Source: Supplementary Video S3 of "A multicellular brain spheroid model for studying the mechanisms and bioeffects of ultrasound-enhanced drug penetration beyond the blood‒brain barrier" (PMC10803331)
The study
The authors build 3D human brain spheroids from iPSC-derived neurons and astrocytes plus primary brain microvascular endothelial cells, pericytes and microglia. Endothelial cells and pericytes sit at the periphery. They use the spheroids to test how ultrasound-targeted microbubble cavitation (UTMC: ultrasound applied with gas-filled microbubbles) acts on a blood-brain barrier model.

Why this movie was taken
It is the vehicle control for an experiment with GsMTx4, a mechanosensitive channel inhibitor; this spheroid did not get the inhibitor. It was preloaded with Fluo 4-AM (green), an intracellular calcium indicator that is brighter when calcium is higher. Cells at the spheroid surface are imaged live in medium with microbubbles; because the surface is curved, some cells are out of focus. Single panel, labelled Fluo 4-AM. Ultrasound: 1 MHz, 250 kPa peak negative pressure, 10 µs pulses every 10 ms for 10 s. The paper's matching plot covers 30 s in 120 frames (about 0.25 s per frame), with UTMC from 1 to 10 s (frames up to about 40). No clock or scale bar is printed.

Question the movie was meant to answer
Does calcium signal in surface cells change with UTMC, and if so, when and in which cells?

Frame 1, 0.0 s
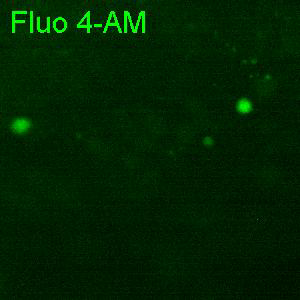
The surface of this spheroid, where endothelial cells and pericytes form the barrier-like outer layer, is at baseline before ultrasound, nominally by about a second. Resting cells generally hold cytosolic calcium near 100 nM, against roughly millimolar calcium outside, by pumping it out or into the endoplasmic reticulum. Any opening in the membrane therefore lets calcium rush in. Oscillating microbubbles push, pull and shear nearby membranes, which could open mechanosensitive channels such as Piezo1 (a GsMTx4-sensitive candidate) or tear small pores. In other endothelia, raised calcium drives actomyosin contraction and loosens junctions, a plausible route to barrier opening. With no inhibitor here, any channel response should be intact.

Most of the surface gives only a faint, diffuse Fluo-4 signal, as expected of loaded cells with low resting calcium, though poor loading or defocus on the curved surface would look similar. Two rounded bodies, probably whole cells, are already bright, and a smaller one is moderately so. They may hold high calcium because they are stressed or dying, or may simply have taken up more dye; one intensity cannot separate these. The scattered puncta are perhaps cell fragments or dye-filled compartments. Nothing here identifies cell type. Because these bright bodies precede ultrasound, they cannot count as responses to it.

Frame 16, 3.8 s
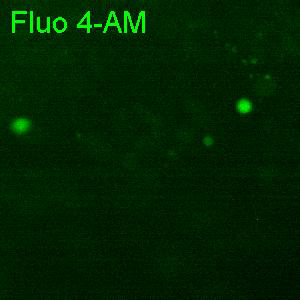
The surface cells show no calcium response yet, although by the plot's timing ultrasound has been on for nearly 3 s, or roughly 280 pulses. The faint cell layer stays at its baseline Fluo-4 level apart from flicker between frames, and no new cell lights up. Mechanosensitive channels open within milliseconds in other cells, and Fluo-4 follows calcium quickly, so a large influx in an in-focus cell should already be visible. The rounded bodies have not shifted either, so nothing shows that ultrasound is acting on the tissue. The pulses may simply not have started in this recording. Otherwise few bubbles touch these cells, entry is still too small to outrun buffering and pumping, or the response needs a slower step such as store release or ATP signalling. Small rises in defocused cells could be missed.

The rounded bright bodies also hold their brightness and shape. A large membrane tear would probably let dye escape and dim them, so nothing suggests rupture so far. Their steady signal fits sustained high calcium or heavy dye loading equally well.

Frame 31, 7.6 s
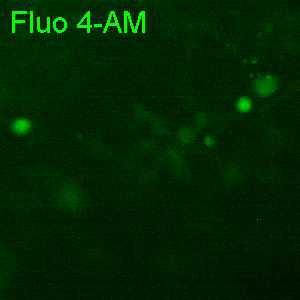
Surface cells now raise their cytosolic calcium at almost the same moment in several separate places. Between 5.8 and 6.3 s Fluo-4 climbs in a large defocused cell, a smaller defocused one beyond the central group, a small cell past the puncta, a patch at the field's edge and an elongated central cell. At about 6.0 s the rounded bodies, motionless until then, also jerk in different directions, so a mechanical push probably reaches the tissue here. Ultrasound may therefore start near 6 s rather than at the nominal 1 s, and the apparent 5 s lag may not be biological. A sudden cell contraction is the alternative. Near-simultaneous, scattered onsets fit bubbles opening channels or pores in each cell, and argue against one spreading wave.

Further central cells follow, and the round cell beside a bright body, faintly visible before, nearly doubles its signal by 7.6 s. That bright body loses about a fifth of its signal from 6.0 s, while the distant one holds, so illumination is steady. Dye escaping through a wounded membrane or falling calcium could explain it. Shape alone does not separate endothelial cells from pericytes.

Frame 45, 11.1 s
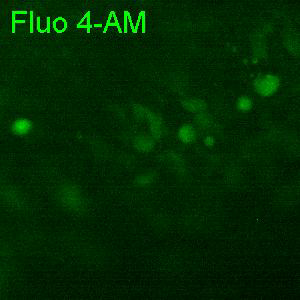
Calcium elevation is spreading to more surface cells, and the cells that have responded stay high. The round central cell climbs steeply until about 9 s and then nearly plateaus, so entry or store release is probably balancing pumping. The round cell at the end of the curved one rises more slowly, and the curved elongated cell brightens mainly from 9.3 to 10.6 s. By 10.6 s Fluo-4 has risen in a spindle-shaped cell near the round one and an elongated cell by the puncta; a distant defocused cell at the edge follows by 11.1 s. Many of these late onsets lie beside cells already raised, as ATP or gap-junction spread would produce. If pulses began with the tissue's jolt near 6 s, bubbles are still acting, so direct entry also remains possible.

The dim tissue between these cells brightens too, by about a seventh since 7.6 s, probably from small rises in defocused cells, though stray light from bright cells may add to it. The fading bright body has lost more than half its signal while the distant one holds, so bleaching is unlikely. Dye leaking through a damaged membrane fits, as would falling calcium.

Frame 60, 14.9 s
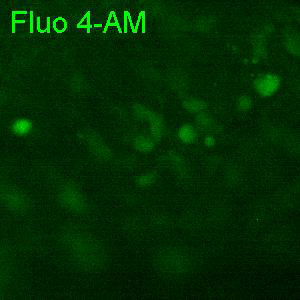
Calcium recruitment continues past the nominal end of ultrasound at 10 s. Fluo-4 rises in a large defocused cell from about 11 to 13 s and in an elongated cell beside the central group over about the same period. A defocused cell on the far side of the group follows between 12 and 15 s, and another, far from it, is lighting up at 14.9 s. If the pulses really ended at 10 s, ATP, gap-junction signals or slow store release must drive these onsets. If they began with the jolt near 6 s, a 10 s exposure is still running and direct bubble action is not excluded. Most newcomers lie outside the early central cluster, as outward spread predicts, but early responders were already scattered and no clean wavefront forms.

The central responders stay high, so influx or store release still offsets pumping, or clearance is slow. The dim tissue around them keeps brightening slightly.

The fading bright body has lost about four fifths of its signal by 14.9 s while keeping its outline, as its larger neighbour stays bright. Dye leakage through a membrane wound looks likelier, though a calcium fall remains possible.

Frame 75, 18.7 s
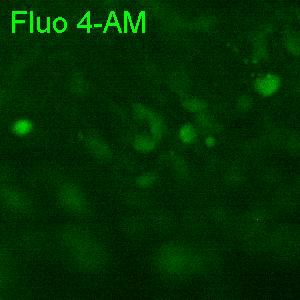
Calcium is still rising at one side of the responding area, while the central cells hold a plateau. The defocused cell that was lighting up at 14.9 s brightens quickly until about 16.6 s, then stays high. The broad dim region beside it also raises Fluo-4 clearly, ending about half above its starting level, and the increase reaches toward the field's edge by 18.7 s. These are probably cells below focus joining one after another, as diffusing ATP or gap-junction signals would recruit them; delayed store release in each is an alternative. This phase lies well after the nominal end of ultrasound, but if pulses began with the jolt near 6 s they would end near 16 s, so its start could still overlap the stimulus.

The curved cell, its round neighbour and the spindle-shaped cell keep their signal without decline, so entry or release still matches clearance.

The fading body beside the larger bright one is down to about a tenth of its starting signal and its outline blurs. Because the large body holds, local dye loss through a damaged membrane remains the favoured explanation; calcium recovery could also lower Fluo-4, and only a membrane-integrity dye would decide.

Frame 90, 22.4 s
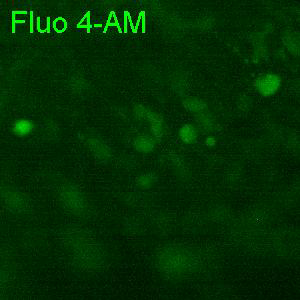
Most responding cells now hold a calcium plateau, and recruitment has slowed to two small newcomers. The curved cell, its round neighbour, the spindle-shaped cell and the large defocused cells keep their 18.7 s Fluo-4 level. The stimulus should be over by either reading of its timing, at 10 s or near 16 s, so a plateau this long probably needs continuing entry, through store-operated channels or unsealed pores for example, or weak pumping; the movie cannot separate these.

One newcomer is a dim, probably defocused cell beside the distant bright body, which rises between about 19.5 and 21.2 s and then levels off. The bright body stays steady, so spilled dye is an unlikely source. The other is a small cell lying between two earlier responders near the puncta; it begins at about 20 s and is still climbing at 22.4 s. So late an onset, one of them next to cells raised ten seconds earlier, fits delayed ATP or gap-junction signalling or slow store release, while a spontaneous rise cannot be excluded.

The fading body is almost at background and has not refilled, consistent with dye loss but not proof of it.

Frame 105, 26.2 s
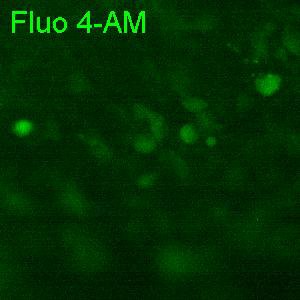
No surface cell newly joins, and those already raised hold their calcium. Only the small latecomer near the puncta is still brightening, more slowly now, so whatever spread the signal, perhaps ATP or gap-junction coupling, has probably faded or run out of responsive cells. The curved cell, its round neighbour and the spindle-shaped cell keep nearly the same Fluo-4 signal. A few defocused cells look slightly dimmer, but the change is only a few per cent and is not convincing recovery.

Store release alone would probably have decayed by now, so continued entry or impaired pumping remains the likelier basis for the plateau. In other endothelial cells, strong shear opens Piezo1 first and TRPV4 then carries a calcium rise lasting minutes (PMC7948745). In brain endothelial monolayers, calcium stayed high until about 80 s after a 10 s exposure to short pulses with microbubbles (PMC13139967). A plateau of this length is therefore not unusual, and this movie may end too soon to separate reversible signalling from lasting injury. Because this is the vehicle control, only comparison with GsMTx4-treated spheroids can tell how much depends on mechanosensitive channels.

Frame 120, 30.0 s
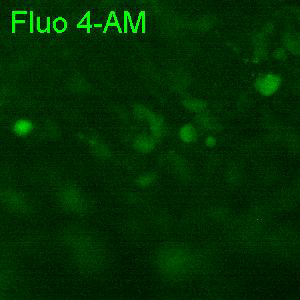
The responding surface cells end the recording with calcium still raised, 14 to 20 s after ultrasound should have stopped depending on when it began, and no new cell joins. The curved cell and its round neighbour stay well above their starting Fluo-4 signal. The round central cell and a few defocused cells are a few per cent below their highest level by 30 s, while the distant bright body holds. This could be the first sign of pumping overtaking entry, but a small focus shift could also produce it.

Overall, calcium rises almost at once in scattered cells at about 6 s, together with a jolt of the tissue, then in their neighbours and in the dim tissue between, mostly by 17 s, with two last recruits near 20 s. That pattern fits local bubble-driven entry followed by slower signalling between or within cells, with continued entry or impaired pumping probably sustaining it. The movie cannot separate channels from membrane pores, identify the cell types, or exclude spontaneous activity without an ultrasound-free control.

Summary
Cells at the spheroid surface keep resting cytosolic calcium low by pumping it out or into stores, so opening channels, pores or stores raises Fluo-4 signal. At 0.0 s most cells are dim, and a few rounded bodies are already bright. Nothing changes up to 3.8 s. At about 6.0 s the tissue jolts, and calcium rises within half a second in several separate cells, then in more central cells and a round cell beside a bright body by 7.6 s. Recruitment spreads to neighbours and to dim, defocused tissue until about 17 s, with two last small cells starting near 20 s. Responders hold a plateau to 30.0 s, with dimming of only a few per cent in some. A plausible account is local bubble-driven entry, then slower signalling between or within cells, with continued entry or weak pumping sustaining the plateau. One initially bright body fades from about 6 s and nearly vanishes by 22.4 s.

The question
The movie answers partly. Calcium does rise, in many surface cells: compare 0.0 s with 7.6 s, then 14.9 s and 22.4 s for later recruits. The diffuse signal between them rises by about a third, although stray light may add to it. Onset is near 6.0 s, which is 5 s after the nominal start, but the simultaneous jolt suggests ultrasound really began then; if so, 10 s of pulses end near 16 s and most recruitment falls within them. The pre-existing bright bodies are not calcium responders. Cell types cannot be assigned without markers, and defocused cells may be missed. The matched GsMTx4 spheroid shows a similar jolt, at about 6.8 s, and a rise in only a few cells, with almost no diffuse increase. That fits a role for mechanosensitive channels, but it is one spheroid each, and bubble contact may differ. Controls without ultrasound or microbubbles are still needed.

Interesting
1. Late recruitment: a defocused cell and the broad region beside it rise from about 14 to 18 s, and two small cells only near 20 s. ATP release, gap-junction coupling or delayed store release could explain this; confidence is high for the rises, low for mechanism, and only the last two clearly follow the stimulus if it began near 6 s. Apyrase, P2 receptor or gap-junction blockers, and store depletion would test it.

2. Loss from one bright body: it starts to fade with the jolt, halves in about 4.5 s and does not refill, while another bright body holds. Dye leakage through a membrane wound is my favoured reading, with moderate confidence; calcium recovery is possible. In brain endothelial monolayers, Fluo-4 loss in heavily porated cells was also put down to likely dye leakage (PMC13139967). Propidium iodide plus a calcium-insensitive dye would decide.

3. A jolt with the first calcium rise: bodies that had been still shift in different directions at 6.0 s, as several distant cells begin to respond. In the GsMTx4 spheroid the shift comes a frame or more before most calcium rises, so a mechanical push as trigger is likelier than cell contraction, with moderate confidence. Recording the ultrasound trigger with the frames, and imaging the bubbles beside each cell, would test which contacts make a cell respond.

